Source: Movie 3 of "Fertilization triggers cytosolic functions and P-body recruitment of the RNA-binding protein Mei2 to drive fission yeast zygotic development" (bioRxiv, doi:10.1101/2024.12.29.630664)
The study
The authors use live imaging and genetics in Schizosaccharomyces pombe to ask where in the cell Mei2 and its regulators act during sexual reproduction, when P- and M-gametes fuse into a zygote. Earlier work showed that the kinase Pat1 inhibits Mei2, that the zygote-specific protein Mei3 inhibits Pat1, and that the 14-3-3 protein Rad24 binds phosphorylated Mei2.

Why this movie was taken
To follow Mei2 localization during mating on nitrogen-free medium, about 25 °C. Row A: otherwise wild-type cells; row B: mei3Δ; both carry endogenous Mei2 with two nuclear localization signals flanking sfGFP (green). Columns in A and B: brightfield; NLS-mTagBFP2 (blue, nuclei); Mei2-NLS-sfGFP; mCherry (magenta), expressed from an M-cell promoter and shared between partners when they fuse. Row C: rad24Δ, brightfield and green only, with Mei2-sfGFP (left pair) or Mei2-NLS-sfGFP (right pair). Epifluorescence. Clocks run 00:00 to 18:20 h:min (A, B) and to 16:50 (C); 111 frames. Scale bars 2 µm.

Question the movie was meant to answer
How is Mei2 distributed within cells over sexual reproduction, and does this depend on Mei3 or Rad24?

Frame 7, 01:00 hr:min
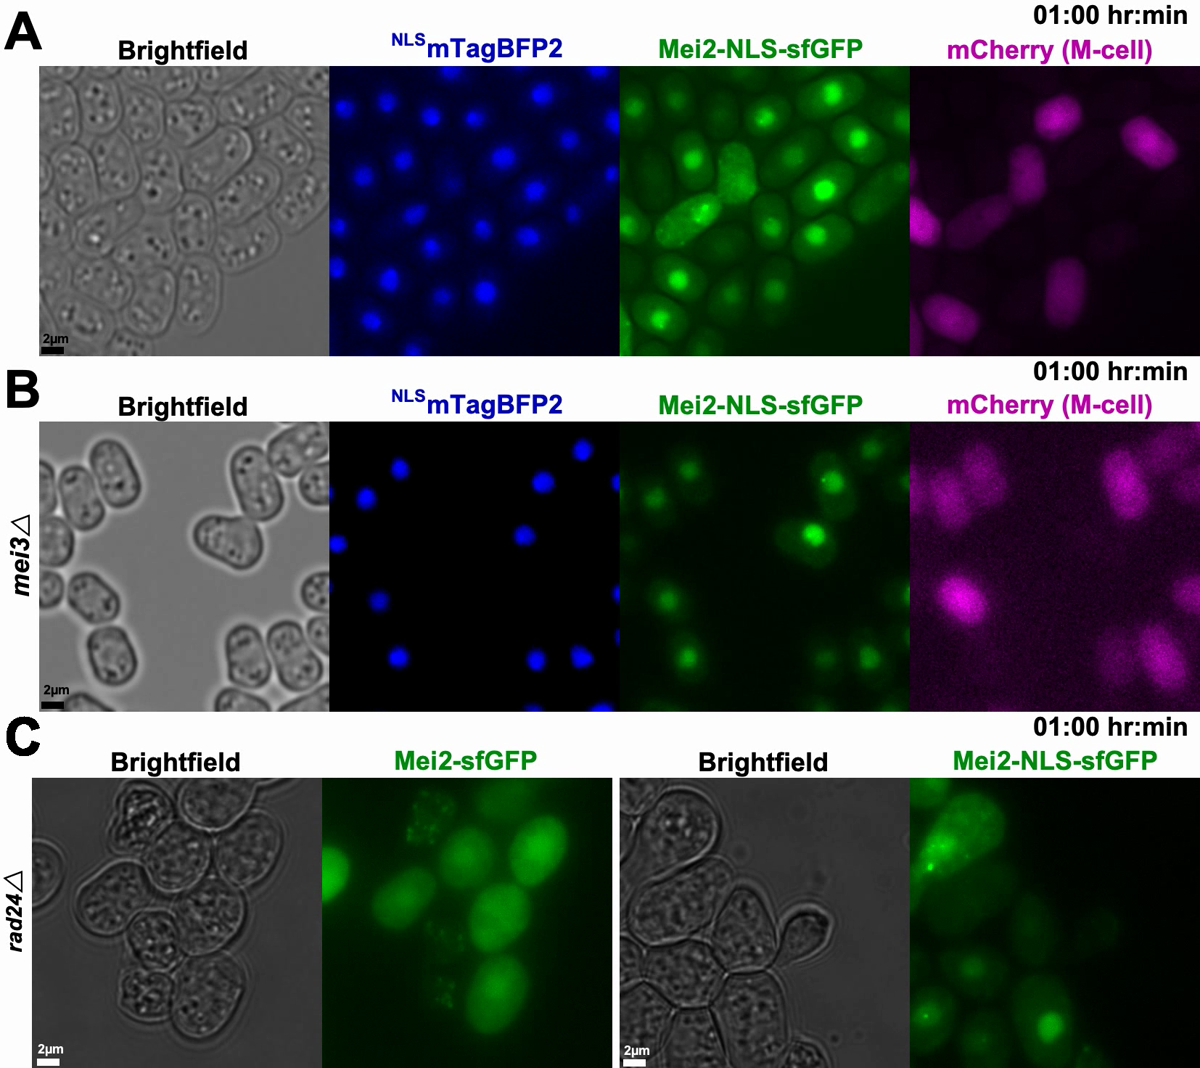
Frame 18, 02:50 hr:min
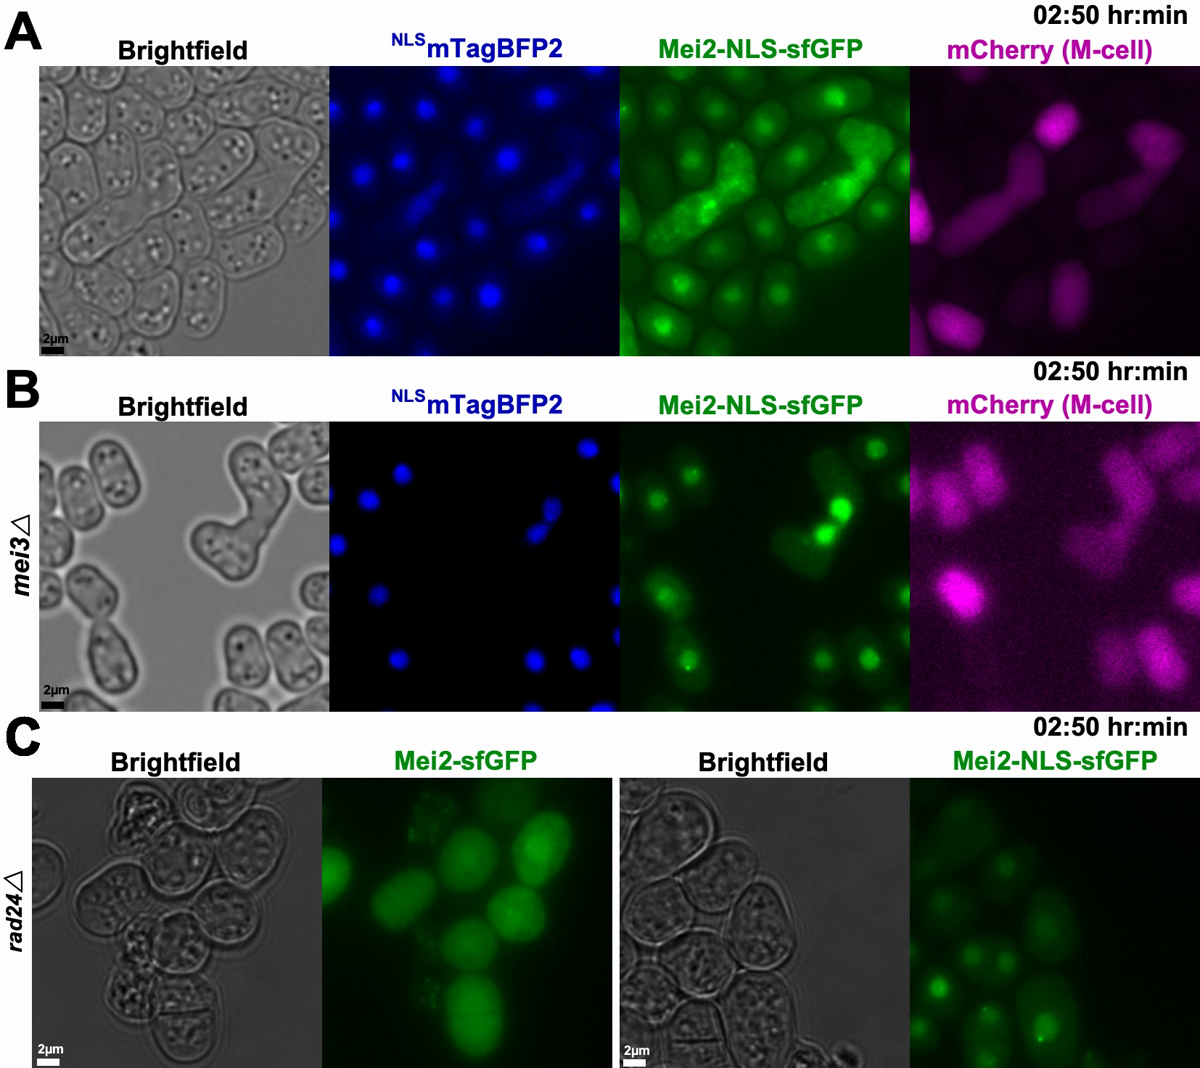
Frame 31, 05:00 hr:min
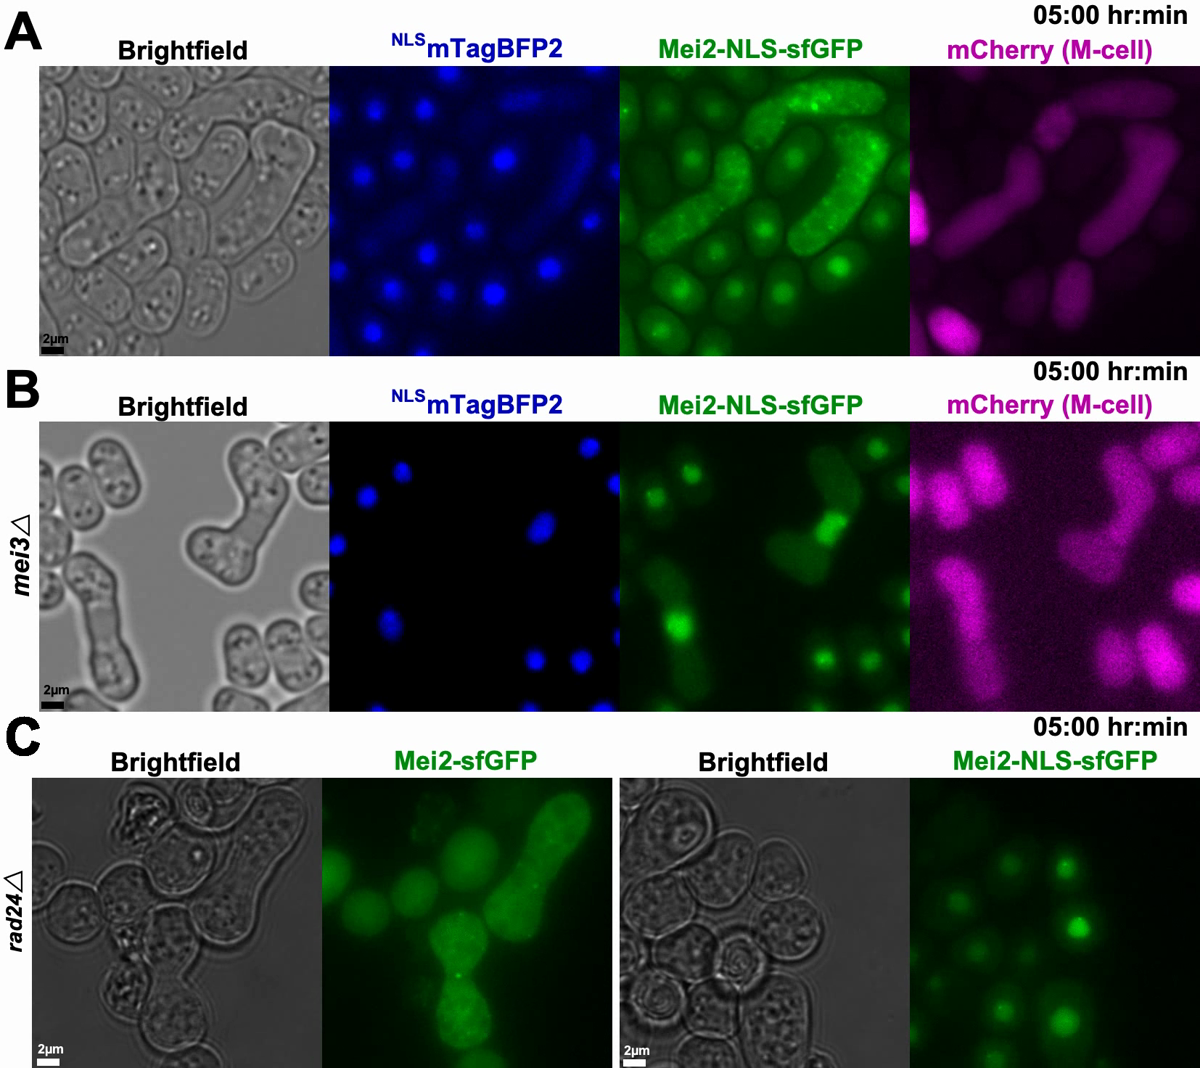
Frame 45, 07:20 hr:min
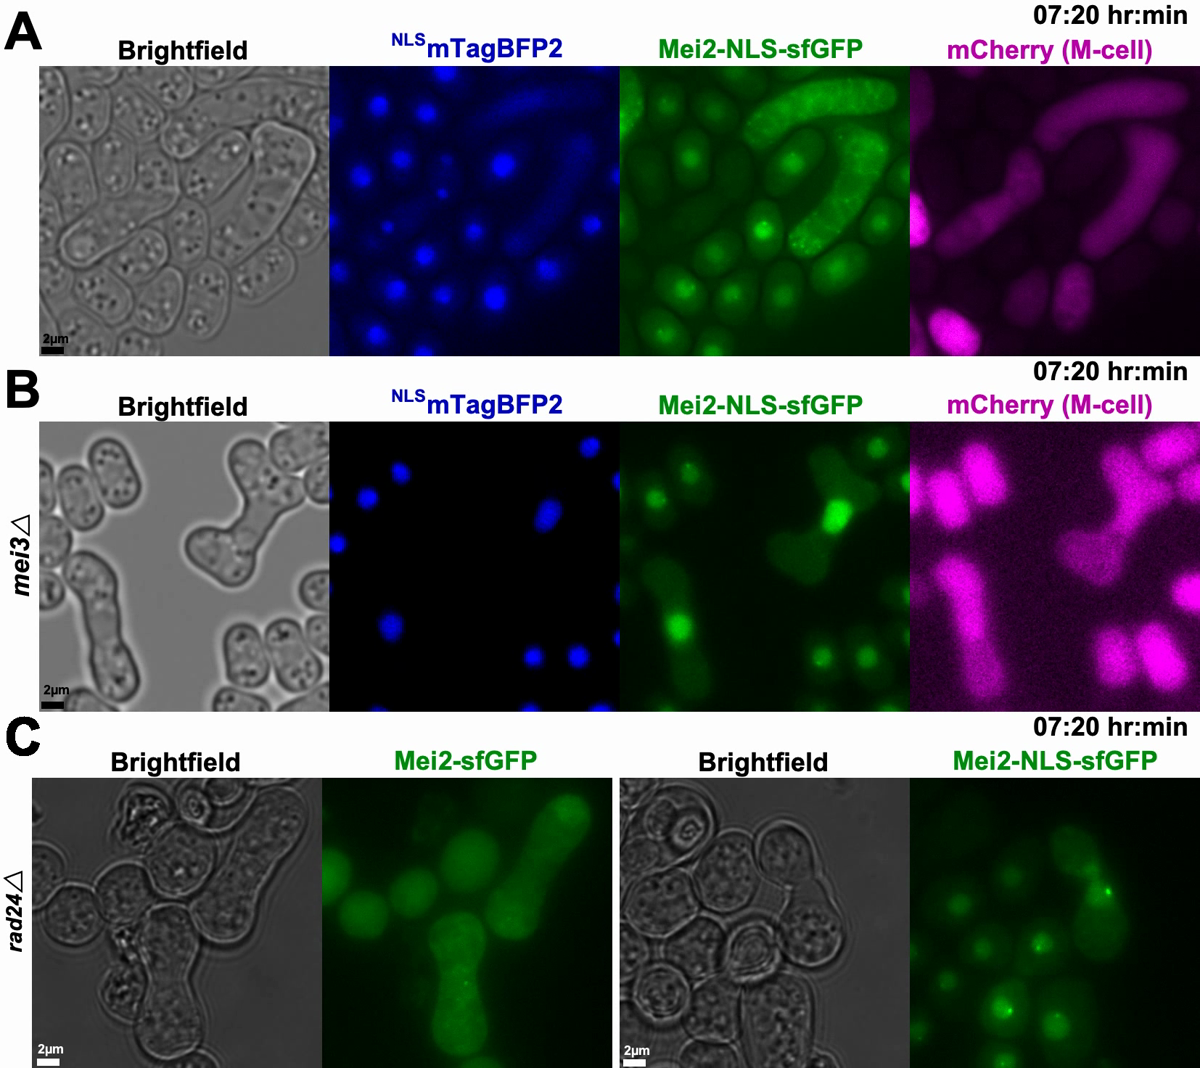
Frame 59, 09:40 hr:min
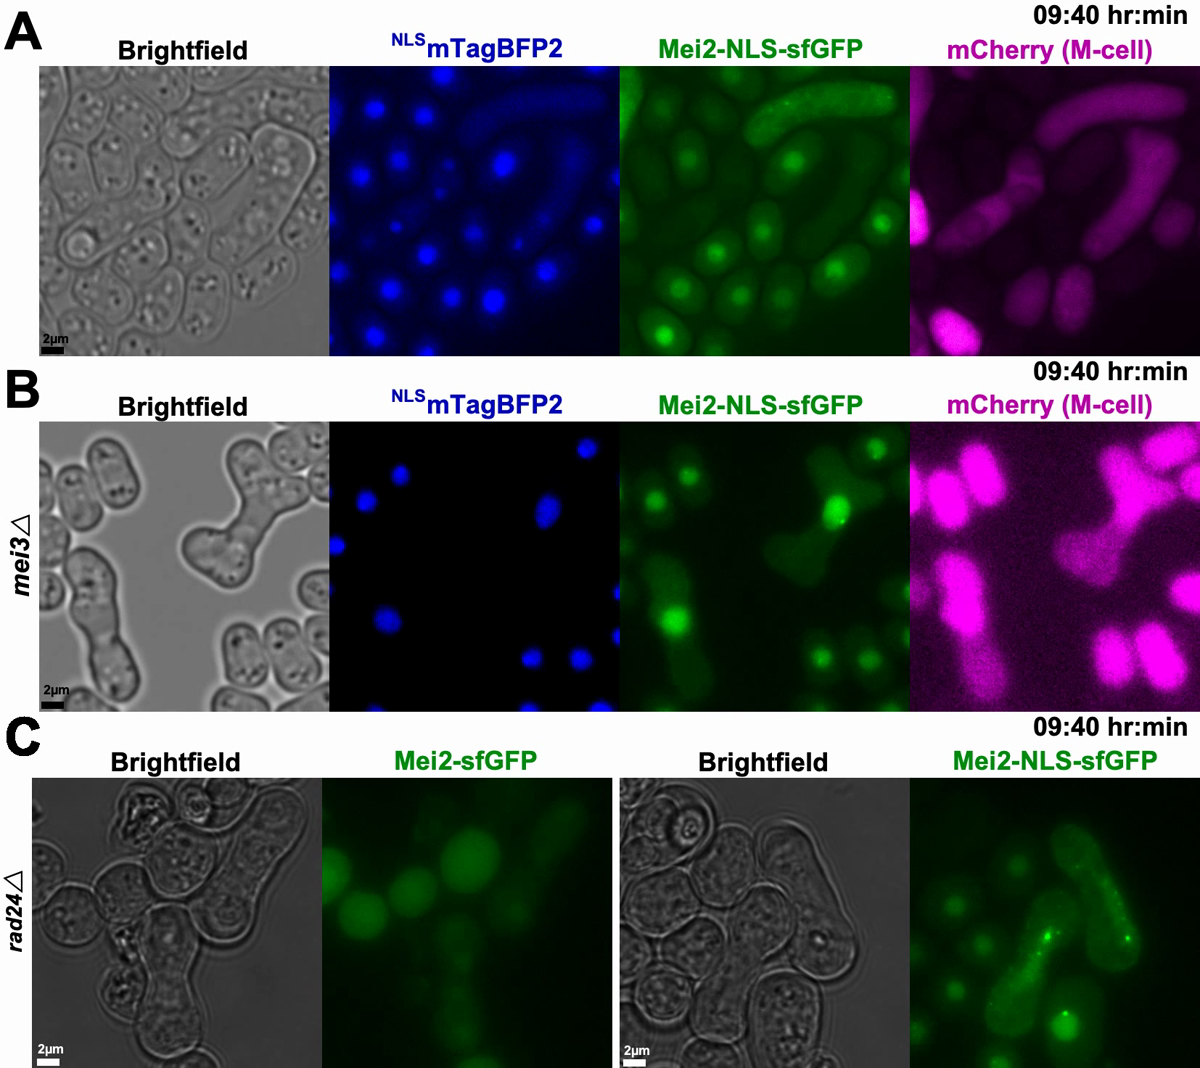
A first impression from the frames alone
A generic NLS cargo also weakens in wild-type zygotic nuclei but not in mei3Δ zygotes. Seen: after fusion NLS-mTagBFP2 becomes dim and streaked in wild-type zygotes, alongside Mei2 redistribution, while mei3Δ nuclei stay compact and bright. Inference: part of the Mei3-dependent shift could be a general change in import, export or nuclear leakiness at meiotic entry, rather than specific retention or export of Mei2. An elongated moving nucleus smears in epifluorescence and dilution may lower the signal, so this is not yet a transport defect. It bears directly on how the movie's main result is interpreted.

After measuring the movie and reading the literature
Nuclear marker leaks in mating yeast without Mei3
A simple nuclear marker becomes less concentrated in the nucleus in wild-type yeast zygotes, but it also does so, somewhat less, in zygotes lacking Mei3 and in four arrested partner cells that never fused, so the apparent absence in this movie is largely a display setting that cut faint blue signal to black.

The mei3-delta half of this finding fails its main test. Row B looks spared because nearly nine tenths of its blue pixels are black, so cytosolic marker could not appear there. In movies where the blue background was kept, mei3-delta zygotes do show blue cytosol, and the nuclear ratio falls in 4 of 4 zygotes measured with distance-matched rings (a fifth only by a cruder capsule).

The wild-type half holds. In row A, 3 of 3 zygotes end at ratios of 2.0-2.8 while 9-12 unfused nuclei in the same frames stay near 5. Total signal of zygote 1 is flat. Streaks are the elongated nucleus of meiotic prophase; when one nucleus became compact its ratio rose from 2.1 to 3.5, and its Mei2 ratio rose too. Elongation at constant concentration is too weak in simulation, 10.2 to 7.7.

Is Mei3 involved at all? In Movie 1B, two wild-type zygotes read 3.4-4.9 and three mei3-delta zygotes 4.1-5.7. That modest difference fits the finding, but could equally come from meiotic nuclear shape or stage. Against the finding, cells that cannot fuse, and so should not express Mei3 (source paper: Mei3 undetectable in gametes), also change: 4 of 4 nuclei in arrested fus1-delta partners fall to 3.2-4.1 while nine bystanders stay at 8.0. Those cells had been arrested for hours, so ageing is not excluded.

Several measurements temper this reading. Unfused controls in Movies 1B (a single nucleus) and 2C drift down themselves, so the fusion-linked fall in mei3-delta is smaller than half. Gametes in Movie 1B fall little before fusion. Blue and green correlate weakly in fus1-delta cytosol. 

For Mei2, the Mei2-NLS and marker ratios of row A fall by similar factors in zygote 1 (2.67 to 1.44-1.66; 5.3-5.8 to 2.8-3.3) and covary in both zygotes tested (r 0.65, 0.69). Part of the wild-type ratio change may therefore be general, and no normalization to the marker was found in the text passages or five figures opened. This does not overturn Mei3-dependent Mei2 export: Mei2-NLS stays strongly nuclear in mei3-delta, although the general marker weakens there too.

Seen: lower marker ratios in the counted cells. Untested: import, leak, synthesis, deterioration. The nearest known event, virtual envelope breakdown, comes at anaphase II. Raw z-stacks with a larger NLS cargo in wild-type, mei3-delta and fus1-delta cells would decide.

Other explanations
1) Mei3-dependent general transport change (about 20% as a real additional part, under 10% as the whole). For: wild type 3.4-4.9 against mei3-delta 4.1-5.7 in Movie 1B, 2 and 3 zygotes. Against: mei3-delta and fus1-delta also fall.
2) Optics only: elongated nucleus, haze, motion, z-projection (about 15%). For: N/C rebounds on compaction; Methods allow single planes or projections. Against: fus1-delta nuclei are not long streaks (area 329-443 px) yet fall; simulation too small. Nuclear thinning fails: minor axis correlates negatively with brightness (-0.3 to -0.6).
3) Bleaching or ageing. For: bystanders drift in Movie 2C and 1B. Against: bystanders in Movies 2B and 3A stay level.
4) Green bleed-through into blue. For: blue and green in fus1-delta cytosol correlate weakly (r 0.18-0.57), so a small contribution is not excluded. Against: a spot with green 165 shows blue 19, and bleed cannot lower nuclear signal.
5) Virtual nuclear envelope breakdown: anaphase II only, too late.
6) Specific Mei2 export coexists: zygote 1 Mei2 N/C was 2.13 at f5 with BFP still 5.3 (one zygote, one time point).

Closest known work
Nearest opened: PMC4735346 (passages), review of virtual nuclear envelope breakdown: nuclear and cytoplasmic molecules mix in anaphase II, meiosis I transport maintained, nup132-delta prophase permeability unaffected. Same: NLS cargo losing compartmentation in fission yeast meiosis. Left as new: a partial fall hours earlier, also in mei3-delta zygotes and unfused fus1-delta cells. 
PMC7712896 (passages): Rpn11 leaves at anaphase II; a small cytosolic fraction in prophase not ruled out; other cargo. 
PMC7815208 (passages): Mei3 and Mei2 in zygotes; no NLS-reporter partition found. 
PMC4359684 (abstract only): elongated moving nucleus for about 2 h; explains the streaks. 
A search on mating and nuclear import gave protein-specific results only, titles and abstracts not opened.

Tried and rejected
Row B as a direct control: clipped. Fixed discs at cell ends: nuclei cross some, others may lie outside the cell before fusion. Capsule N/C: cytosol distance differs between gametes and zygotes, which exaggerated the fall and made matched wild type overlap mei3-delta; replaced by distance-matched rings. My earlier statement that matched wild type equals mei3-delta until late prophase is withdrawn. A capsule N/C of 41.6 (Movie 2C, f30 gamete) came from near-zero cytosol and is not used. One pre-fusion wild-type pair in Movie 1B reads low by ring at f16 (4.8-4.9; b), contrary to the trend and unexplained. Nuclear thinning: rejected. Area does not track N/C in zygote 1 (r -0.09) although it does in zygote 2 (-0.73). Frame-to-frame covariation of BFP and Mei2 is weak in zygote 1 (0.37) and strong in zygote 2 (0.72). Movie 4D masks failed. Display offsets prevent strict comparison between movies.

